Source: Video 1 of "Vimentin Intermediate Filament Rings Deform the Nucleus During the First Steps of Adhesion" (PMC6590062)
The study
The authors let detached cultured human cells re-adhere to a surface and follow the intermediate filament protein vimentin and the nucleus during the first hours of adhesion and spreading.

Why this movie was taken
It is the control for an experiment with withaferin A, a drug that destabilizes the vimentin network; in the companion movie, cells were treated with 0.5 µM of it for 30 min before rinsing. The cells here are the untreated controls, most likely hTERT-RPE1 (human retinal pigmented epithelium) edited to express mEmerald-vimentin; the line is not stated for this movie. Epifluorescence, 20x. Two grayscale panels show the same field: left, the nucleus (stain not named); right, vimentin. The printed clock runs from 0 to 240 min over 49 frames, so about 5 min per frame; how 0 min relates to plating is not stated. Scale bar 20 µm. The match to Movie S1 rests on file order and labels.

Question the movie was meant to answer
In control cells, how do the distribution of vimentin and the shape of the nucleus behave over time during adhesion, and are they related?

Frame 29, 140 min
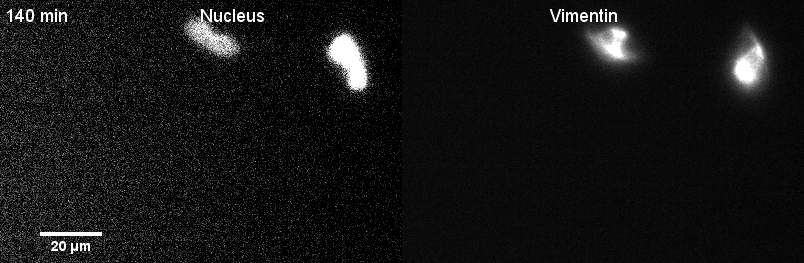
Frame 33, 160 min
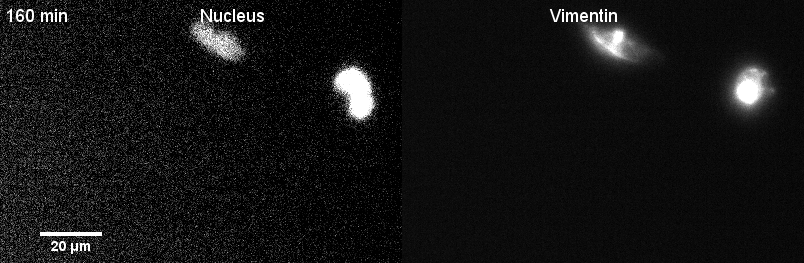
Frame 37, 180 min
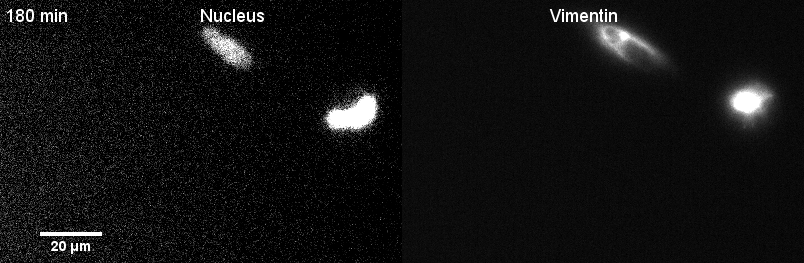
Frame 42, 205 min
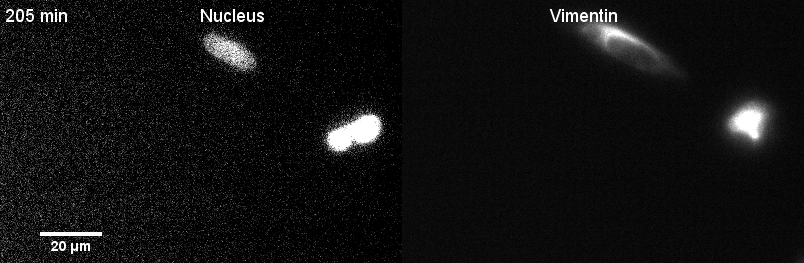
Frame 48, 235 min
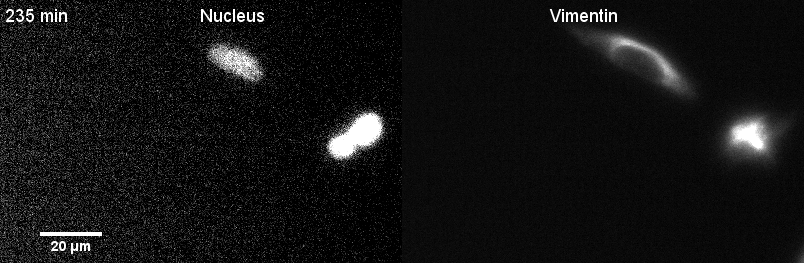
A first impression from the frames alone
A vimentin arm appears at the future cleft before the nucleus is deeply notched there. Seen: at 175-180 min the nuclear edge facing away from the clump is smooth. At 185 min a spike leaves the clump and crosses the nucleus, with only a slight nick at its end. The arm lengthens and thickens, and by about 200-205 min a clear notch lies at its bright tip. The hollow facing the clump becomes shallower as this happens. Inference: the order of events and the position opposite the clump's bulk fit a band or ring tightening from the far side better than a lump pressing from the near side. Widefield cannot exclude vimentin settling into a fold that was already opening, or a roll that turned both into view. This is the movie's best case for local order in time between a vimentin strand and a constriction.

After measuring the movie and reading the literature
Vimentin strand seen before one nucleus is cleft
In one re-attaching human cell, a thin vimentin strand was visible across the nucleus 15 minutes before a deep cleft opened abruptly at that spot, but cause was not tested and the cell turning over could give a similar picture.

What would settle cause cannot be done with these files: cutting the strand, imaging in 3D to exclude a roll, and faster frames. What follows is order and position in one cell, one episode.

When RPE1 cells re-attach, a dense vimentin knot lies beside the nucleus and thin strands run round it as rings; the source paper shows that nuclei are indented under them. The first reader proposed that in the poorly spread cell a vimentin arm reaches the future cleft before it deepens.

The local order holds, with corrections. The far nuclear edge is smooth in 12 of 12 frames at 125-180 min (0.8 ± 0.24 px). A strand crosses the nucleus at 185 min with a small nick; the nick almost disappears at 195 min; at 200 min there is a 5.7 px (1.8 µm) cleft that persists. Strand and notch coincide in 12 of 12 frames. The opening is a single 5-min step, not gradual tightening. Bright dots on the far edge at 125-170 min suggest that strands were there earlier, unseen in side view. The nucleus was already two-lobed at 0-75 min, and the authors marked it as deformed then (Figure S2B).

At 195 min two strands are visible and at 200 min one. I first read this as gathering that cleaves the nucleus. Checks went against it as a rule: in the withaferin movie 12 of 15 one-strand frames have no notch, and in the confocal movie two strand peaks remain beside a deep cleft. My by-eye claim of convergence there is withdrawn, since tracking failed in most frames.

The withaferin movie is a mixed repeat. A strand lies on a smooth nucleus for 70 min and a notch appears beside it at 230 min, but an earlier notch at 130 min came as the strand was just appearing and then faded, and strand strength does not predict depth. Strand presence is therefore not sufficient.

The best explanation is a far-side band, part of a ring, that indents the nucleus (about 50%); the cleft at the strand tip speaks against the knot pressing from the near side. The main rival is a roll or tilt showing an old cleft and its ring (about 30%), then vimentin entering a fold made by something else (about 15%).

The paper already reports the rings, the deformation and their alignment, and calls onset synchronous. Vimentin at nuclear concavities is known in cancer cells. What remains new is a small one: a 15-min lag and an abrupt opening, in a single cell. It is a modest new case of a known phenomenon.

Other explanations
1. Roll or tilt brings an existing cleft and its ring into view. About 30%. FOR: two-lobed at 0-75 min; fast turning at 165-180 min; edge dots before the arm; near hollow and far cleft swap at 200 min. AGAINST: at 195-200 min in-plane angle changes 5 degrees and length 3%; rolling about the long axis would not bring two strands to one point. A modest tilt could align strands at different depths, so it is not excluded.
2. Vimentin settles into a fold made by something else, or the fold draws strands together. About 15%. FOR: order within 5 min is unresolved; tubulin sometimes accompanies rings (paper); S2 notch at 130 min. AGAINST: strand visible 15 min before the deep cleft in S1.
3. Knot presses from the near side. About 4%. AGAINST: cleft lies at the strand tip on the far edge.
4. Segmentation, saturation or bleed-through. About 1%. AGAINST: visible in raw panels, two measures; vimentin bleed would fill a notch.

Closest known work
Nearest: PMC6590062 (source, opened): same rings, same deformation, same local alignment. Left as new: a measured 15-min lag between visible strand and deep cleft, and abrupt opening, in one cell; it qualifies the word 'synchronous'.
PMC11647624 (passages opened): vimentin accumulates at nuclear concavities in MDA-MB-231 cells and its depletion restores shape; in the passages read, fixed-cell evidence and no strand-to-cleft timing.
PMC13558057 (abstract only): keratin bundling coupled to nuclear uncaging in stretched epithelia; different filament and outcome.
PMC12237251 (keyword check only, no match).
Kamei 1994 and Parysek and Eckert 1984: known only through the source's discussion.

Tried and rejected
Strand number as a predictor of a notch: S1 10 of 15 one-strand frames against 1 of 9 two-strand frames, but S2 3 of 15 against 1 of 8, so it does not carry over. Strand intensity as predictor: fails in S2. S3 strand spread: first tracker jumped between cells; the second sat on the tip only in about frames 15-16, where spread (SD 36-42 degrees) shows no clear collapse. My earlier by-eye claim that S3 strands converge to one bundle as the nucleus becomes cleft is withdrawn. Whole-nucleus solidity was too blunt. Strand fluorescence adding up: 1210 then 1604 at 195-200 min, spoiled by clipping. Six literature searches, titles and abstracts only.

